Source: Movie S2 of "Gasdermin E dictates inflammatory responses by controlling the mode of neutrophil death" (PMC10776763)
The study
The authors culture neutrophils from normal mice and from mice lacking the pore-forming protein gasdermin E (GSDME), and test what GSDME does in the death these short-lived cells undergo without any added stimulus.

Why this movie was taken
It is the Gsdme knockout half of a pair; Movie S1 shows wild-type neutrophils. Neutrophils purified from the bone marrow of 8–12-week-old male mice sit in medium in a glass-bottomed dish at 37 °C. Single panel: brightfield (grey) overlaid with fluorescence. Green is FITC-Annexin V, which binds phosphatidylserine exposed on the cell surface; red/orange is propidium iodide (PI), which labels nucleic acid in cells whose membrane has become permeable. 60x oil objective, one image every 5 min for 15 h (181 frames). Scale bar 15 µm. No clock or genotype is printed in the frames; the genotype comes from the caption and file order.

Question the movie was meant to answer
How do the shape, size, Annexin V and PI staining of individual neutrophils without GSDME change over hours in culture, and what becomes of each cell?

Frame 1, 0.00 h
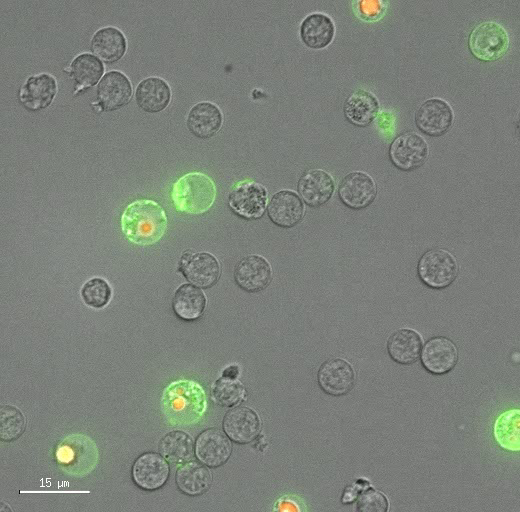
Neutrophils are short-lived cells that, once out of the marrow, run a built-in death programme without needing a trigger. In apoptosis, caspase-3 dismantles the cell, the nucleus condenses, and phosphatidylserine flips to the outer leaflet, where Annexin V binds it. In other cells caspase-3 can also cleave GSDME, freeing a fragment that perforates the plasma membrane and turns apoptosis into lytic death. These neutrophils lack GSDME, so the movie asks whether dying cells shrink and keep their membrane sealed, or still swell and admit PI by another route.

Most cells are alive now: round, about 8 µm wide, granular, and negative for both probes. A few carry small ruffled or tail-like protrusions, suggesting an active cortex. A minority are already dying or dead. Two coarsely textured cells bear only patchy Annexin V, probably early apoptosis. One pale, distended cell has an Annexin V rim but no clear PI, while several others, some nearly 10 µm across, combine Annexin V with PI in one or two compact balls, consistent with condensed nuclei inside a permeable membrane. Membrane failure is therefore possible without GSDME, though these cells died before filming, perhaps through ageing or purification damage, so their route is unknown.

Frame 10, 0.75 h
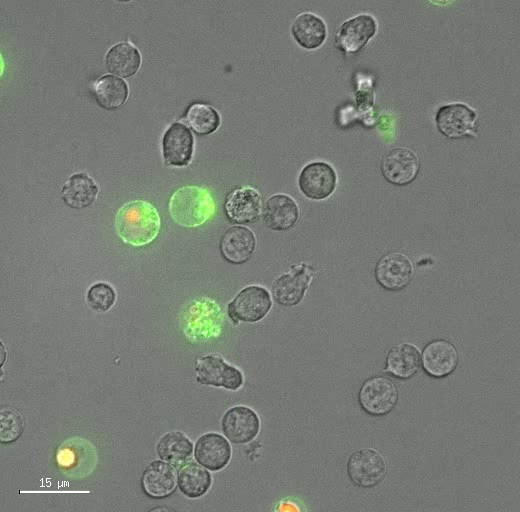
Most neutrophils are still alive and have become more motile, so the death programme has barely advanced in 45 min. Several round cells have polarised into elongated, ruffled or tailed shapes, and some change outline within minutes. That reversible remodelling points to working actomyosin, and these cells stay negative for both probes. Some displacement is probably passive, because dead cells drift too.

No healthy-looking cell clearly turns Annexin V- or PI-positive. Of the two coarsely textured cells, one keeps its small Annexin V patch and excludes PI. The other abruptly shows a compact dark core with bright lobes at the end, still without PI. This could be apoptotic blebbing and shrinkage, but it may also have lifted out of focus or be in contact with another cell.

The distended Annexin V-positive cell also remains PI-negative, so phosphatidylserine exposure and swelling need not bring immediate permeability to PI. Another dead cell's PI balls look dimmer as it shifts, which may reflect focus rather than DNA loss.

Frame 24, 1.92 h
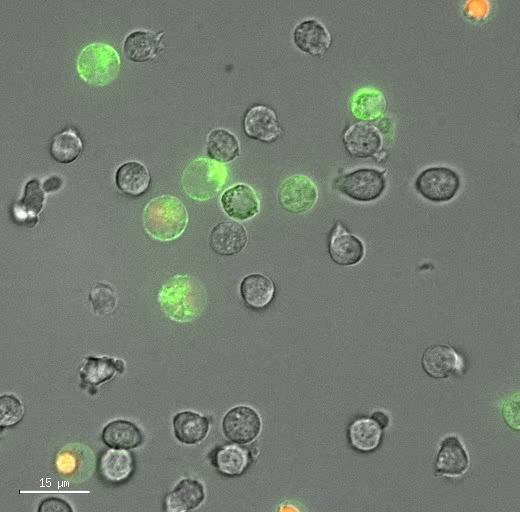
The death programme now starts in cells under observation: four neutrophils lose phosphatidylserine asymmetry, probably as caspases activate scramblases and stop flippases, and all exclude PI. Two were smooth and round. Annexin V emerges faintly around 1.1–1.2 h and builds over about 40 min with little change in diameter, so exposure precedes obvious blebbing or shrinkage here. The other two are the coarsely textured cells. One contracts into dark, granular lobes around 1.2 h, then rounds up by 1.33 h with dark granules at its periphery and Annexin V around its whole rim. The other, lobed at 0.75 h, is already round again at 0.83 h and then brightens strongly. Its lobes were probably its own brief, reversible blebs, since no other cell lies near it before or after, although a cell passing over it cannot be excluded.

The distended cell still excludes PI. In one already permeable neighbour, compact PI balls become dim and diffuse across successive frames, suggesting chromatin loosening or loss, though rotation contributes. Most other neutrophils remain negative and keep extending ruffles and tails, so death is asynchronous.

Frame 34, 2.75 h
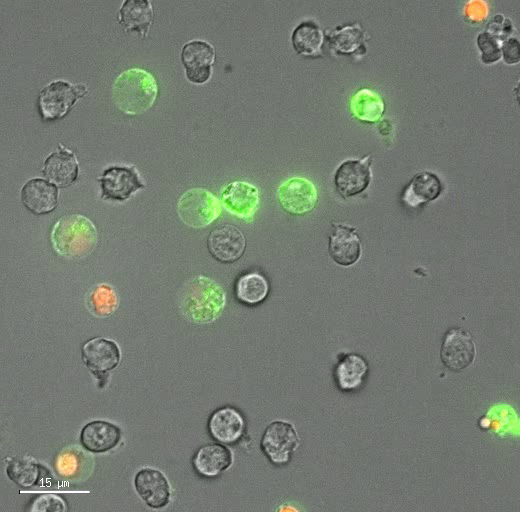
A neutrophil-sized or slightly smaller cell now loses its membrane barrier under observation, so lysis can occur here without GSDME. This cell, about 6 µm wide, turns pale between 1.75 and 1.92 h while it carries neither probe, as if its cytoplasm were thinning. By 2.08 h PI has entered faintly, and over the next 40 min it fills a textured body of about 5.5 µm, nearly as wide as the original cell, while the membrane lifts away as a pale halo about 7.5 µm across with only a faint Annexin V rim. PI entry without a preceding bright Annexin V phase, into chromatin that is not condensed into balls, suggests primary necrosis, though the cell may have been damaged earlier or be a non-neutrophil marrow cell with a large nucleus.

The neutrophils that exposed phosphatidylserine earlier and can still be followed behave differently: Annexin V strengthens while they hold their size and exclude PI. The coarsely textured one also becomes more irregular at its edge, consistent with apoptotic cortical contraction. The distended cell remains PI-negative too.

Meanwhile, two unlabelled cells break into several lobes around 2.0–2.1 h and are rounded by 2.75 h, so lobing alone does not signify death.

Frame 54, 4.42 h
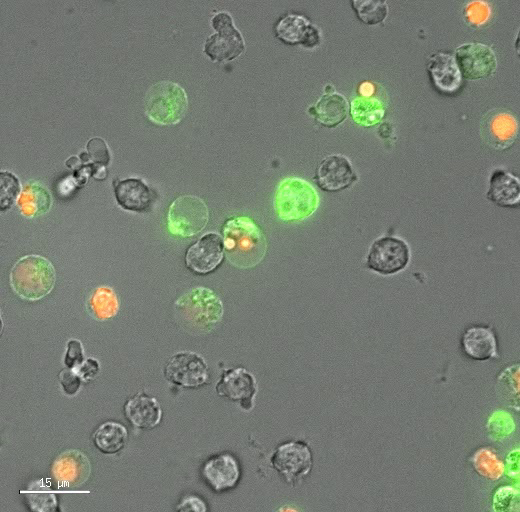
Apoptosis now passes into lysis in both coarsely textured neutrophils, so GSDME is not essential for swelling or membrane failure, as found for some other caspase-driven deaths (PMC12697764). Each keeps its neutrophil size for over an hour after phosphatidylserine exposure, then balloons within minutes. In one, the change falls between 3.1 and 3.3 h: a smooth, pale dome spreads to about 10 µm, leaving granules and Annexin V crowded to one side. It still excludes PI at 3.6 h, but its condensed nuclear balls stain by 3.75 h. The other balloons between 3.75 and 3.83 h and has admitted PI to one nuclear ball by 4.08 h. Probably the membrane detaches from a failing cortex and water enters before larger breaks form; NINJ1 or another gasdermin could contribute.

A previously ruffled cell fragments into lobes around 2.9–3.6 h, contracts, then shows Annexin V from about 4.1 h, consistent with apoptotic blebbing. Another neutrophil, rounded and touching an unlabelled neighbour, gains Annexin V over the same half hour at nearly constant size, so exposure is spreading with and without extensive blebbing. Two more cells are now lobed but unlabelled.

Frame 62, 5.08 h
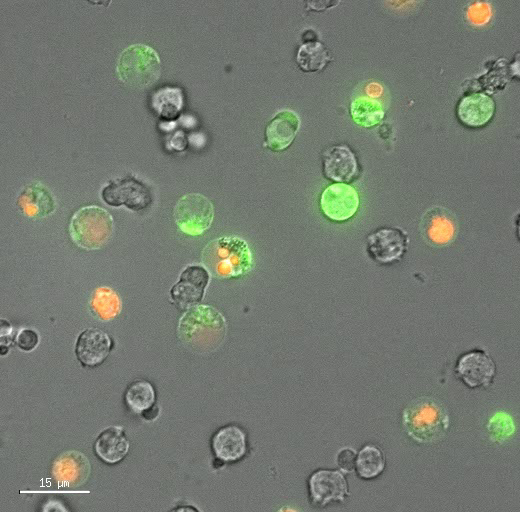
Several neutrophils advance through apoptosis with their membranes still sealed, and no cell I can follow newly admits PI. The recently blebbed cell gains Annexin V around a rounded internal body, probably its condensed nucleus. It sheds small Annexin V-positive beads at about 4.7 h, then briefly rounds up. A strongly Annexin V-positive neighbour goes from about 9.5 µm and angular to a smooth 8 µm sphere. This fits loss of adhesion or apoptotic contraction, although a flattened cell rounding up could look smaller without losing volume.

The two lobed cells keep reshaping their lobes for 40 min without either label, suggesting that the cortex is still contractile and that prolonged blebbing can precede phosphatidylserine exposure here. Several other unlabelled cells now carry a round knob, possibly early blebs.

Both lysed neutrophils remain ballooned rather than collapsing. In one, the PI-filled nuclear ball fades to a ring from about 4.8 h, perhaps as chromatin loosens or leaks from its core, though focus could contribute.

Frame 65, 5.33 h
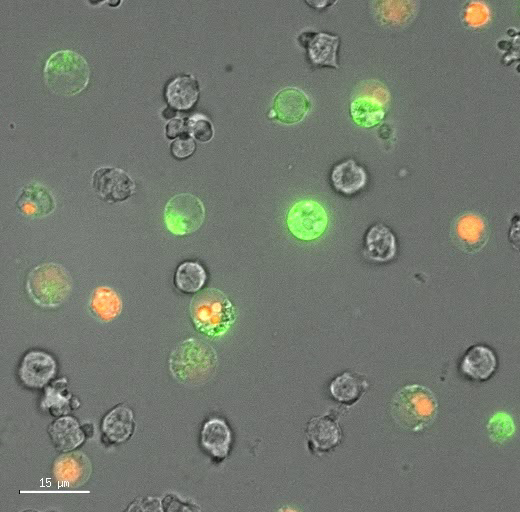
An unlabelled neutrophil carries blebbing to an extreme without measurable phosphatidylserine exposure. By 5.17 h it is a rosette of about five smooth spheres, which are still clustered and negative for both probes at 5.33 h. Probably its actomyosin is squeezing cytoplasm into lobes that stay joined or tethered. Lobing is not always one-way, though: the two-lobed cell beside a lysed neutrophil rounds up by 5.17 h and then looks smaller, about 7 µm, through contraction or loss of spreading.

No followed cell newly admits PI. The bright Annexin V-positive sphere reveals round internal bodies, perhaps condensed nuclear lobes or vacuoles, and widens slightly if at all. The cell that was already distended at the start keeps its pale dome with Annexin V crowded to one side. This layout preceded lysis in the coarsely textured cells, but here it has lasted for over five hours and no nucleus shows in the dome, so it may be either a sealed balloon or an older ghost that has lost its DNA.

In one lysed neutrophil, the PI ring gives way to diffuse signal across the dome, favouring chromatin dispersal over focus alone. The other's three nuclear balls stay compact, so nuclear breakdown lags membrane failure by a variable time.

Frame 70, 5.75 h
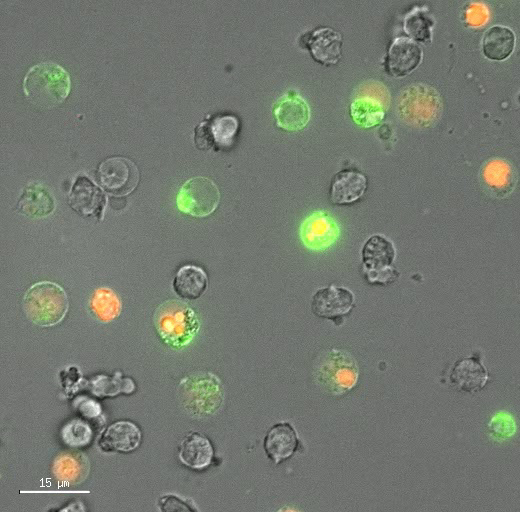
Apoptosis turns lytic in the brightest Annexin V-positive neutrophil, this time without ballooning. It stays a smooth, sealed sphere until 5.50 h; within five minutes its outline becomes angular, PI reaches its condensed nucleus, and it looks slightly smaller. Its membrane probably failed while the cytoskeleton still held the cell together, so swelling is not a required step toward permeability here. The cell distended since the start still shows no PI, which means either that its balloon is sealed or that it has no DNA left to stain.

An unlabelled, previously motile cell becomes lobed at about 5.6 h, then balloons to roughly 9 µm by 5.75 h with neither probe. If I have tracked it correctly past a touching neighbour, swelling can precede detectable phosphatidylserine exposure.

The rosette regroups into fewer, larger lobes, so its spheres had not separated. In a small dead cell, the PI ball fades over about 20 min, consistent with DNA loss or degradation, or rotation out of focus.

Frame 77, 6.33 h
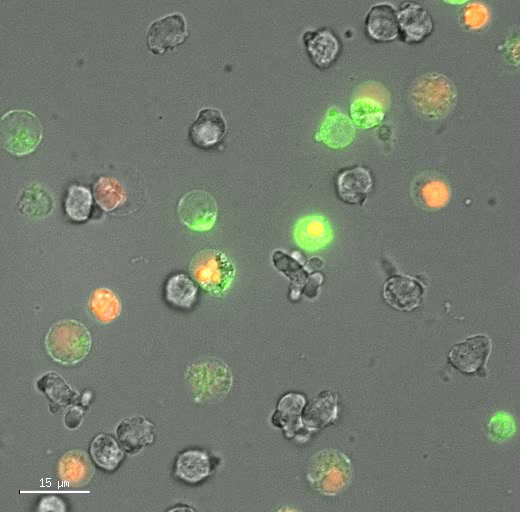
The unlabelled ballooned neutrophil now lyses, completing a second route to membrane failure without GSDME. It swells from about 9 to 11.5 µm as its body fades to a faint ghost by 5.92 h, suggesting that water has entered and diluted, or let out, its cytoplasm. PI is faint at 6.08 h and builds over the next 15 min in a large, textured body, about 7 µm across, pressed to one side. No Annexin V rim is detectable, so swelling and permeability preceded obvious phosphatidylserine exposure here. The stained body shows none of the small condensed balls seen in the lysed apoptotic cells, so primary necrosis is at least as likely as apoptosis turning lytic early, despite the lobing that came first.

Another motile, unlabelled neutrophil takes a different shape. From 6.00 h it blebs, and by 6.25 h it is a dark rod bearing smooth spheres, still clustered and negative for both probes, as expected if a contractile cortex squeezes out cytoplasm before the membrane loses asymmetry.

The distended, asymmetric Annexin V-positive cell still shows no PI and no further swelling. Another Annexin V-positive cell brightens and buds beads from its edge, also PI-negative, so blebbing continues after exposure.

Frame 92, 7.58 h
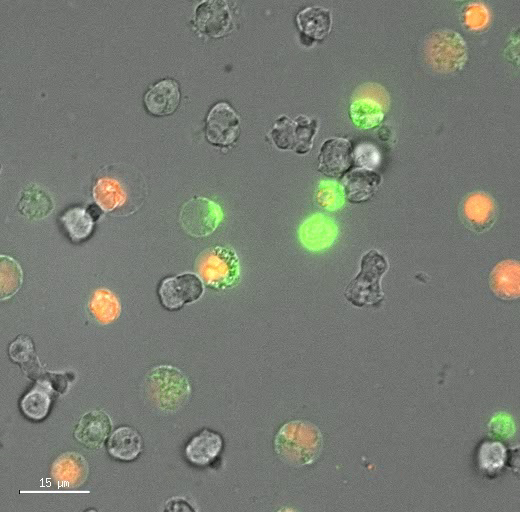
A second Annexin V-positive neutrophil goes from apoptosis to lysis without ballooning, so membrane failure with shrinkage recurs without GSDME. The bead-shedding cell rounds into a smooth sphere by 6.6 h, with a rounded internal body visible at 6.75 h. It excludes PI at 7.00 h, but by 7.08 h it has contracted from about 7.5 to 6.5 µm, become ragged and admitted PI around a nuclear ball, so collapse and permeability arrive together within five minutes. Probably the cortex still constrained the cell when its membrane failed.

In the brightest lysed cell, the compact PI ball disappears between 6.6 and 6.8 h while Annexin V stays strong, consistent with chromatin dispersal or loss, though nuclear signal moving out of focus could contribute.

An unlabelled coarse cell becomes lobed, rounds up, and exposes phosphatidylserine faintly from about 7.0 h. In the upper group, two rounded neutrophils surrounded by or bearing small fragments also turn faintly Annexin V-positive between about 7.0 and 7.6 h. By contrast, the rod with spheres keeps blebbing for an hour without either label, then pulls into a compact lobed body. The cell distended since the start still shows no PI.

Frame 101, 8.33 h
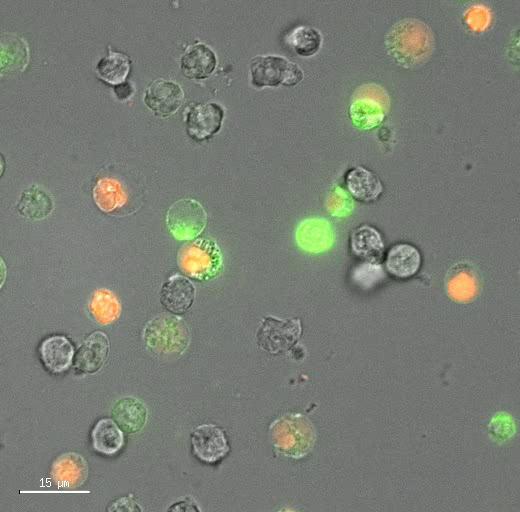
Phosphatidylserine exposure advances while the barrier holds: no followed cell newly admits PI over these 45 min. The faintly Annexin V-positive neutrophil touching an unlabelled neighbour brightens steadily at about 8 µm, and a rounded internal body shows through, probably its condensing nucleus. Three rounded neutrophils in the upper group also carry faint but real Annexin V, and small fragments around them suggest earlier blebs that were shed. An elongated, lobed cell pulls into an oval by 8.25 h and shows Annexin V almost at once, so here the end of lobing coincides with exposure. A cell tumbling near the brightest one may be joining them.

Other unlabelled neutrophils reshape in both directions. One goes from an hourglass to two lobes by 7.67 h, is rounded by 7.83 h, then looks vacuolated, still with a small protrusion. A two-lobed cell beside a lysed one rounds up too, while another stays lobed throughout. Lobing is therefore often reversible contraction, and some of these cells may still be alive and motile rather than committed to apoptosis.

The distended, asymmetric cell still shows no PI. Its Annexin V-rich side changes direction between frames, probably as the whole cell turns, so the cap seems fixed to the body. The lysed neutrophils neither collapse nor break apart.

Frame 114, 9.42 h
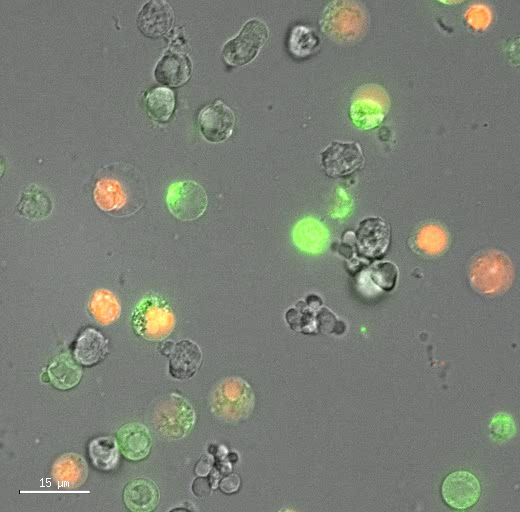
Blebbing now extensively remodels several unlabelled neutrophils, probably because their contractile cortex squeezes cytoplasm out while the membrane stays sealed. One is ruffled at 8.33 h and carries several smooth spheres by 8.83 h. Another, irregular at 8.83 h, is a rosette by 9.4 h, and a third lobes beside the brightest cell at 9.2 h. All remain clusters of spheres about 2–4 µm across, negative for both probes, so this remodelling precedes detectable phosphatidylserine exposure. I cannot tell whether the spheres have separated or remain tethered.

Other neutrophils take the smooth route. The oval cell beside an unlabelled neighbour, faintly labelled since 8.25 h, strengthens and rounds up, still bearing a bleb. A smooth cell tumbling near the brightest one gains Annexin V clearly between 8.3 and 9.0 h at nearly constant size, and the upper-group cells brighten too. Two rounded cells lower in the group brighten around rounded internal bodies, probably condensed nuclei. All exclude PI.

No followed cell newly lyses, and the distended cell remains PI-negative. In the small lysed cell beside the brightest one, PI fades by about 9 h, leaving an Annexin V-positive crescent, consistent with DNA loss, though rotation could contribute.

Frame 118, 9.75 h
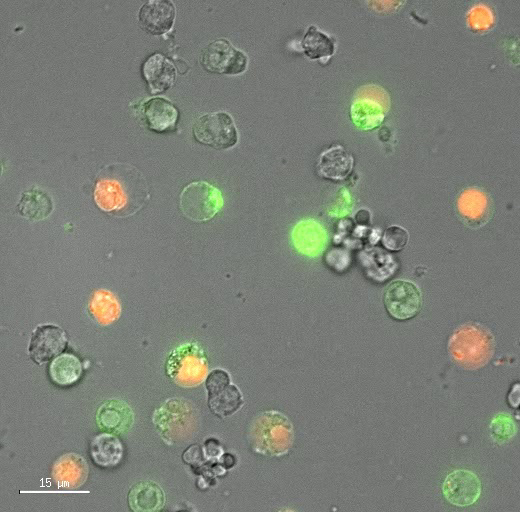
Phosphatidylserine exposure continues to outpace membrane failure: no followed neutrophil newly admits PI over these 20 min. The smooth cell tumbling beside the blebbed cluster, Annexin V-positive since before 9 h, comes back into focus with rounded internal bodies, probably condensed nuclear lobes, and keeps its size. The oval Annexin V-positive cell in the upper group becomes more angular, with ragged Annexin V-bearing material at one edge, suggesting its cortex may still contract after asymmetry is lost.

Unlabelled cells keep blebbing. One cell's small knob enlarges from about 3 to 5 µm, mostly between 9.58 and 9.67 h, as expected if cytoplasm is squeezed through a weak patch of cortex. The lower rosette and the cluster near the brightest cell rearrange without scattering, so their spheres are probably tethered or stuck together, although I lost the other rosette after 9.42 h and it may have joined that cluster.

The distended cell's Annexin V cap turns again, and its dome still shows no PI.

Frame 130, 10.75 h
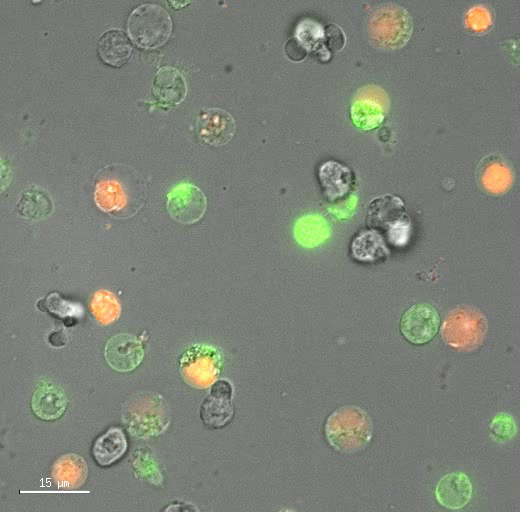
Another Annexin V-positive neutrophil loses its membrane barrier without ballooning. In the upper group, a faintly labelled cell rounds up, turns granular by 10.33–10.42 h and admits PI by 10.50 h at roughly constant size (about 8.5 µm). PI marks several small bodies rather than one ball, probably a fragmented apoptotic nucleus.

A different end comes to a smooth, rounded Annexin V-positive cell low in the group. It is intact around its internal bodies at 9.92 h and, five minutes later in the same place, is a ragged, brighter remnant without clear nuclear PI. So sudden a collapse points to structural failure rather than gradual shrinkage.

Near the first cell, one of two touching unlabelled cells blebs at 10.50–10.58 h and swells by 10.75 h to a pale sphere about 10 µm across, without either probe. This resembles the earlier balloon that ruptured.

The sphere cluster beside the brightest cell gives way to three rounded, unlabelled cells by 10.42 h, so some blebs were probably retracted, though fragments could have drifted away. Two other unlabelled cells newly break into lobes. Other Annexin V-positive cells keep excluding PI, including the distended one.

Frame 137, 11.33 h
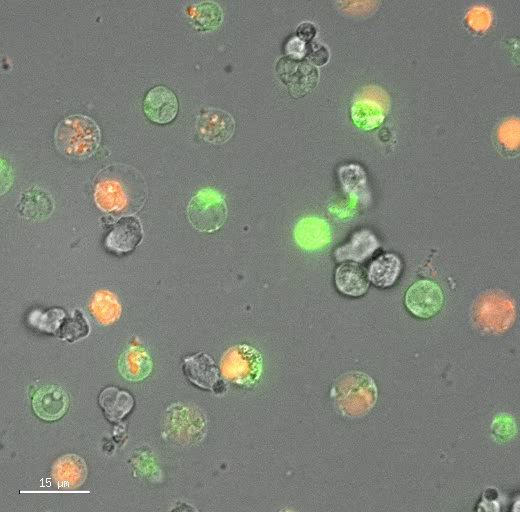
Three more neutrophils lose their membrane barrier without GSDME, by different routes. The unlabelled balloon in the upper group ruptures as the earlier one did: it holds at about 10 µm, shows faint PI by 10.92 h, and by 11.33 h has many small PI-marked bodies and a faint Annexin V rim. Those scattered bodies probably represent a fragmented nucleus, favouring apoptosis turning lytic before obvious phosphatidylserine exposure. In the lower group, an Annexin V-positive cell with dark internal bodies admits PI by 10.83 h and contracts from about 8.5 to 7.5 µm, again lysing without ballooning. At the edge of the field above the upper group, an Annexin V-positive cell that was smooth around one rounded nucleus at 10.58 h has shrunk from about 8 to 6.5 µm and carries PI at one side by 10.92 h.

A neutrophil bearing smooth spheres becomes pale, widens to about 9 µm and gains faint Annexin V by 11.25 h, still excluding PI. Here, blebbing precedes exposure, though overlap with another cell is possible. One of three cells beside the brightest one also gains a faint rim. The ragged oval cell smooths and rounds, suggesting its cortex can still contract or retract protrusions after exposure. The distended cell remains PI-negative.

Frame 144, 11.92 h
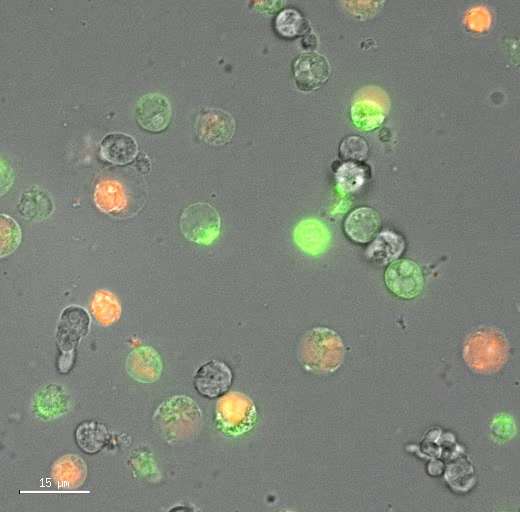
Another sealed apoptotic neutrophil collapses abruptly. A smooth Annexin V-positive cell in the lower group, sealed around its internal bodies, becomes ragged, brighter and slightly smaller between 11.83 and 11.92 h, without nuclear PI. It repeats the collapse seen at 10.0 h, again within five minutes, as if the cell's internal support fails at once; PI may yet follow. Nearby, the PI-filled nucleus of an earlier lysed cell fades to diffuse signal, consistent with chromatin dispersal.

The upper-group balloon stays a whole ghost after lysis. Its many small PI-marked bodies give way by 11.67 h to fewer, larger ones, perhaps as chromatin swells or merges, and its outline is intact at 11.83 h. At 11.92 h only a faint, blurred smear shows beside a motile, unlabelled neighbour, which has probably pushed the ghost out of the focal plane; nothing in the frames shows it tearing.

The faintly labelled sphere-bearing neutrophil rounds to about 8 µm around internal bodies, still excluding PI, so its pale, widened form did not lead directly to lysis. An unlabelled cell in the lower group breaks into spheres and rounds up again, another reversible episode.

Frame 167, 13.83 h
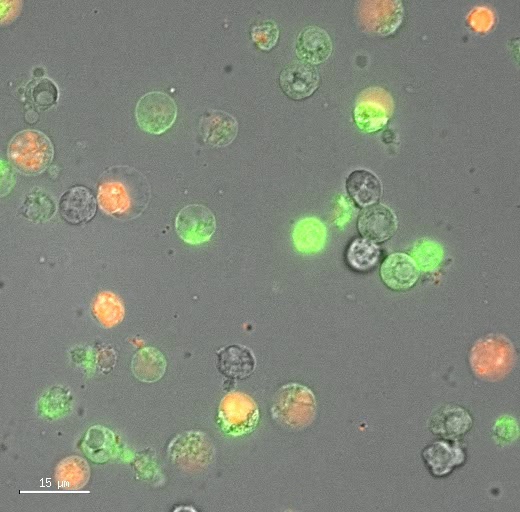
Sealed apoptotic neutrophils increasingly end by collapsing instead of ballooning. Beside the brightest cell, a smooth Annexin V-positive neutrophil holds about 8 µm around its internal bodies until 12.75 h. By 12.83 h it is ragged, brighter and nearer 6.5 µm, and it still shows no PI an hour later. The remnants that collapsed earlier also remain without nuclear PI, so late shrinkage need not lead promptly to detectable permeability, although DNA loss could hide a leak. An elongated, unlabelled cell rounds up by 12.5 h and stays smooth and unlabelled at 13.67 h; five minutes later it is torn into ragged Annexin V-rich material beside a small body with faint PI. A whole cell can therefore break down without detectable prior phosphatidylserine exposure, the Annexin V then perhaps reaching inner membrane surfaces.

Phosphatidylserine exposure spreads: a vacuolated lower-left cell brightens from about 12.8 h, and several formerly unlabelled cells gain faint Annexin V at nearly constant size. Another blebs into lobes around 13.2 h and rounds up again by 13.6–13.8 h, still unlabelled. The upper-group ghost is back in focus and whole from 12.2 h, so lysed neutrophils do not readily fall apart. The distended cell remains PI-negative.

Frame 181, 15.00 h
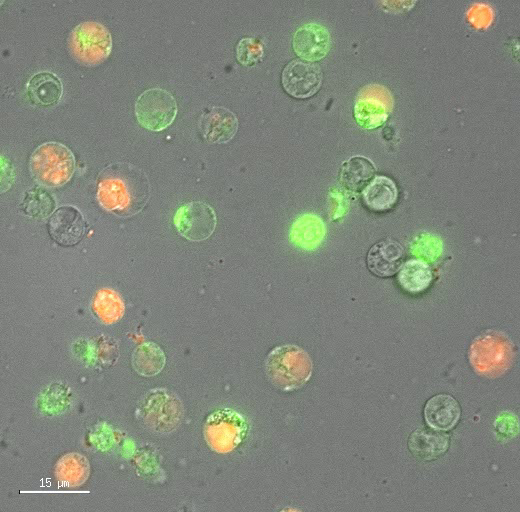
Apoptosis continues with membranes mostly sealed, and no followed neutrophil newly admits PI. In the lower-left group, a rounded, vacuolated Annexin V-positive cell collapses between 14.08 and 14.17 h from roughly 8 µm to a ragged, brighter remnant without clear nuclear PI, repeating the late, abrupt collapse. Probably its cytoskeleton gives way or the cell loses volume at once, although lost DNA could hide a leak.

Phosphatidylserine exposure also spreads: one cell of the upper pair brightens at nearly constant size, and the knob-bearing cell gains a faint rim from about 13.9 h, before its spheres disappear by 14.75 h, retracted or shed. The lobed cell at lower right rounds up by about 14.0 h and later looks faintly labelled, so its lobing ended in rounding and exposure rather than fragmentation.

The distended cell has held its dome and its Annexin V cap without PI for the whole 15 h. Either a balloon can stay sealed for many hours, or this is a leaky ghost with no DNA left; the absence of any visible nucleus favours the second. By 15 h, these GSDME-deficient neutrophils have ended as sealed spheres, shrunken remnants or lysed ghosts. GSDME is therefore dispensable for lysis; whether it makes lysis commoner requires comparison with wild type.

